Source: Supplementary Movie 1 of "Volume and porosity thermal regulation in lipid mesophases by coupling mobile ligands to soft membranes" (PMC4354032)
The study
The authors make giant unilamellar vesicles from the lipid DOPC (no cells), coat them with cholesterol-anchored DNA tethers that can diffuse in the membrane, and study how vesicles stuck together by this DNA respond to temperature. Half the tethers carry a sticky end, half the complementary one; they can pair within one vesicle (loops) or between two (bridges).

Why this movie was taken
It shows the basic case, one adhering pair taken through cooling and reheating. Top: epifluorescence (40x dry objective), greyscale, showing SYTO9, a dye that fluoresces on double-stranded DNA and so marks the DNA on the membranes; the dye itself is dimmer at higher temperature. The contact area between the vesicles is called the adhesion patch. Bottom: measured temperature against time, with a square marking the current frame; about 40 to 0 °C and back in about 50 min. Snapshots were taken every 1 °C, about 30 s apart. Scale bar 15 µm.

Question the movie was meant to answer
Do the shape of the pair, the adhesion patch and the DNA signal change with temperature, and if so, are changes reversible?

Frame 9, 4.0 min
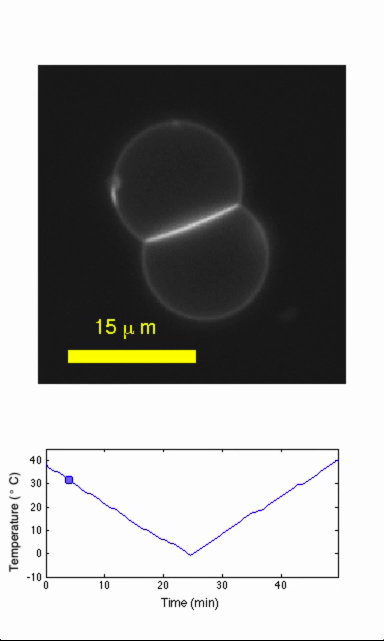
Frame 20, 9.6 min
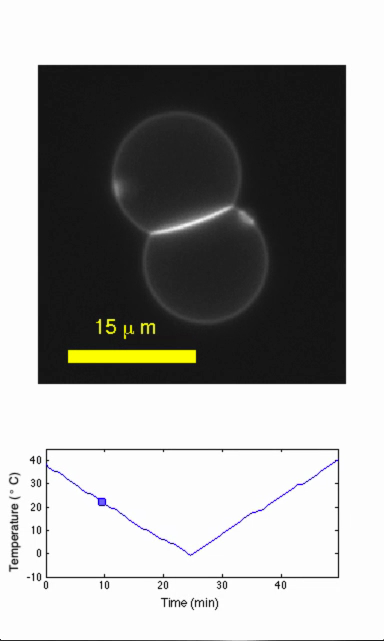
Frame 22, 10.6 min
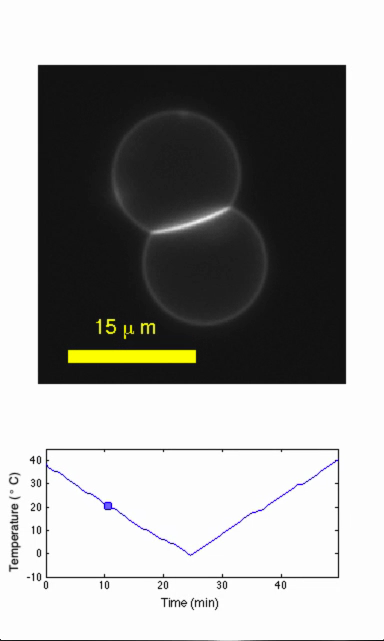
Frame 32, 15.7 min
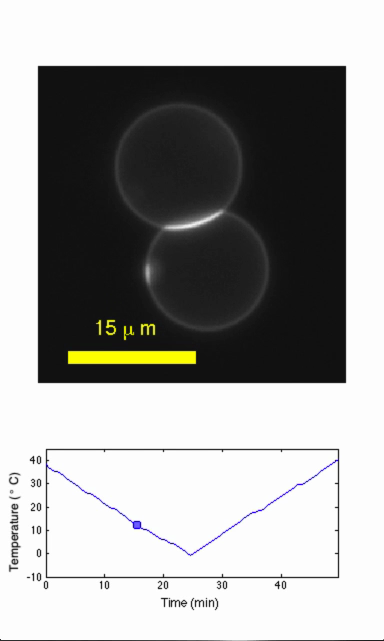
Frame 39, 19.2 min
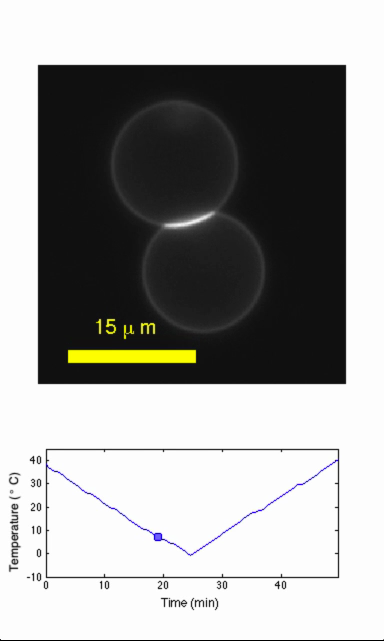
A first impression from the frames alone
Small attached bodies may sit outside a taut host and sink into a slack one, a reversible wrapping switch. Frames: in the cold, the lower vesicle's body shows a bright segment on the host rim with a faint rounded outline outside it (21.2, 26.8, 27.8 min). Near 32–40 °C the host rim is dented and the closed outline bulges inward (44.9, 45.5, 49.5 min). Inference: if these are small DNA-coated vesicles, the segment is a miniature adhesion patch whose curvature depends on which membrane is tauter. Spare area in a warm host would allow partial engulfment, and cooling would push the body out. The flattened rim with haze outside it at 4.0 min, also warm, shows the trend is not uniform. The background does not describe this behaviour.

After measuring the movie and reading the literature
Tiny bodies sink deeper into warm vesicles
In one pair of DNA-linked lipid vesicles taken through one cooling and warming cycle, small bright bodies on the outside stood out like domes in the cold and lay partly sunk into the big vesicles when warm, probably because warmth gives the membranes spare area.

Two things cannot be tested here: that the small bright bodies are vesicles, and that spare membrane area moves them. What follows concerns one pair of vesicles in one thermal cycle.

The bodies drift over the free surfaces of two large vesicles held together by DNA. The first reader proposed that they sit outside a cold, taut host and sink into a warm, slack one. I fitted a circle to each host in every frame and compared each body with that rim.

In the lower vesicle this is clear. Below 12 °C the body is a dim dome outside a bright strip; its measured midpoint is outside the rim in 6 of 8 sharp frames. Above 25 °C it is inside in 3 of 3. In the upper vesicle only one sharp cold frame exists, and the warm midpoint is inside in 8 of 13; in most of the other five an outward strip sits beside the inward lobe. There the evidence is a gradual trend rather than two states. Across sharp frames depth follows temperature in both vesicles (rho -0.67 each), also after allowing for time order (p=0.014) and for focus.

Several results count against a strong reading. Two of the four legs show no significant trend at the main threshold (upper heating, lower cooling), so reversibility is only partly supported. Outer edge alone is not significant. With hazier frames included the trend is borderline, because a body off the focal equator always looks inside. A separate dot stays inside at all temperatures in 7 of 7 frames, so focus does not simply track temperature.

The likeliest cause is the paper's own rule applied to a very unequal pair: warmth adds membrane area and widens contact, cooling removes it. A force balance using the main pair's contact angles and an assumed 0.9 µm body predicts the direction and rough size of the change, but it needs an unmeasured blur allowance and overstates the dome in two cold frames. It predicts graded partial wrapping, not a switch.

The network movie looks consistent by eye; the non-adhering movie lacks a matching body. All five main figures were opened; none plots these bodies, and the text leaves curved patches of unequal pairs uncalculated. The nearest paper, PMC12636076, already shows reversible, area-controlled wrapping of small vesicles by large ones using light. Only the thermal, DNA-linked version would be new. Two-dye, fast 3D imaging over repeated cycles would decide.

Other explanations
1. Projection/defocus: an off-equator body always projects inside the circle; very likely in f20, 30-32, 59. Against it as the whole cause: the trend survives correction for focus width, and a separate dot on the upper vesicle lies inside the rim in 7 of 7 frames with no temperature trend (rho -0.04, p=0.94). About 15%.
2. Composite or different bodies, or a two-part body rolling: the upper vesicle carries at least two objects, and warm bodies look like a lobe beside a strip, which explains the outward warm midpoints. Not excluded. About 15%.
3. Lipid aggregates, folds or internal vesicles: the cold outside dome argues against purely internal vesicles; folds remain possible. About 10%.
4. Stronger adhesion when warm: unlikely; the paper says cooling strengthens DNA bonds yet the patch shrinks.
5. Compression or display scaling: unlikely; edges are scaled to each frame's own ring.

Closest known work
PMC12636076 (opened; Nano Lett 2025), the nearest: small GUVs wrapped by larger ones; spare area sets shallow/deep/full wrapping, and light-made area switches shallow-deep reversibly. Same: vesicle in vesicle, reversible area-controlled partial wrapping. Differs: light and depletion instead of temperature and mobile DNA; controlled 3D data. Left as new: only the thermal, DNA-linked version.
PMC11187966 (opened; Adv Sci 2024): light-made area gives reversible engulfment of condensates. Differs: droplet cargo, light.
PMC4354032 (source, opened): same thermal-area mechanism in near-equal pairs and networks.
PMC4311713 (search result only, not opened): silica uptake depends on membrane state; rigid cargo.

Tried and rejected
Whole-body intensity centroid: dominated by the bright strip, borderline once hazy frames enter. Outer edge alone: not robust to time order. Sign of the midpoint as a two-state score: good in the lower body, fails in the upper (8 of 13 warm inside). Dropping f32 raises the lower-body correlation to -0.81 (n=11), not used as the headline. On/off switch or full engulfment: not seen. Searches for a thermal precedent found none.

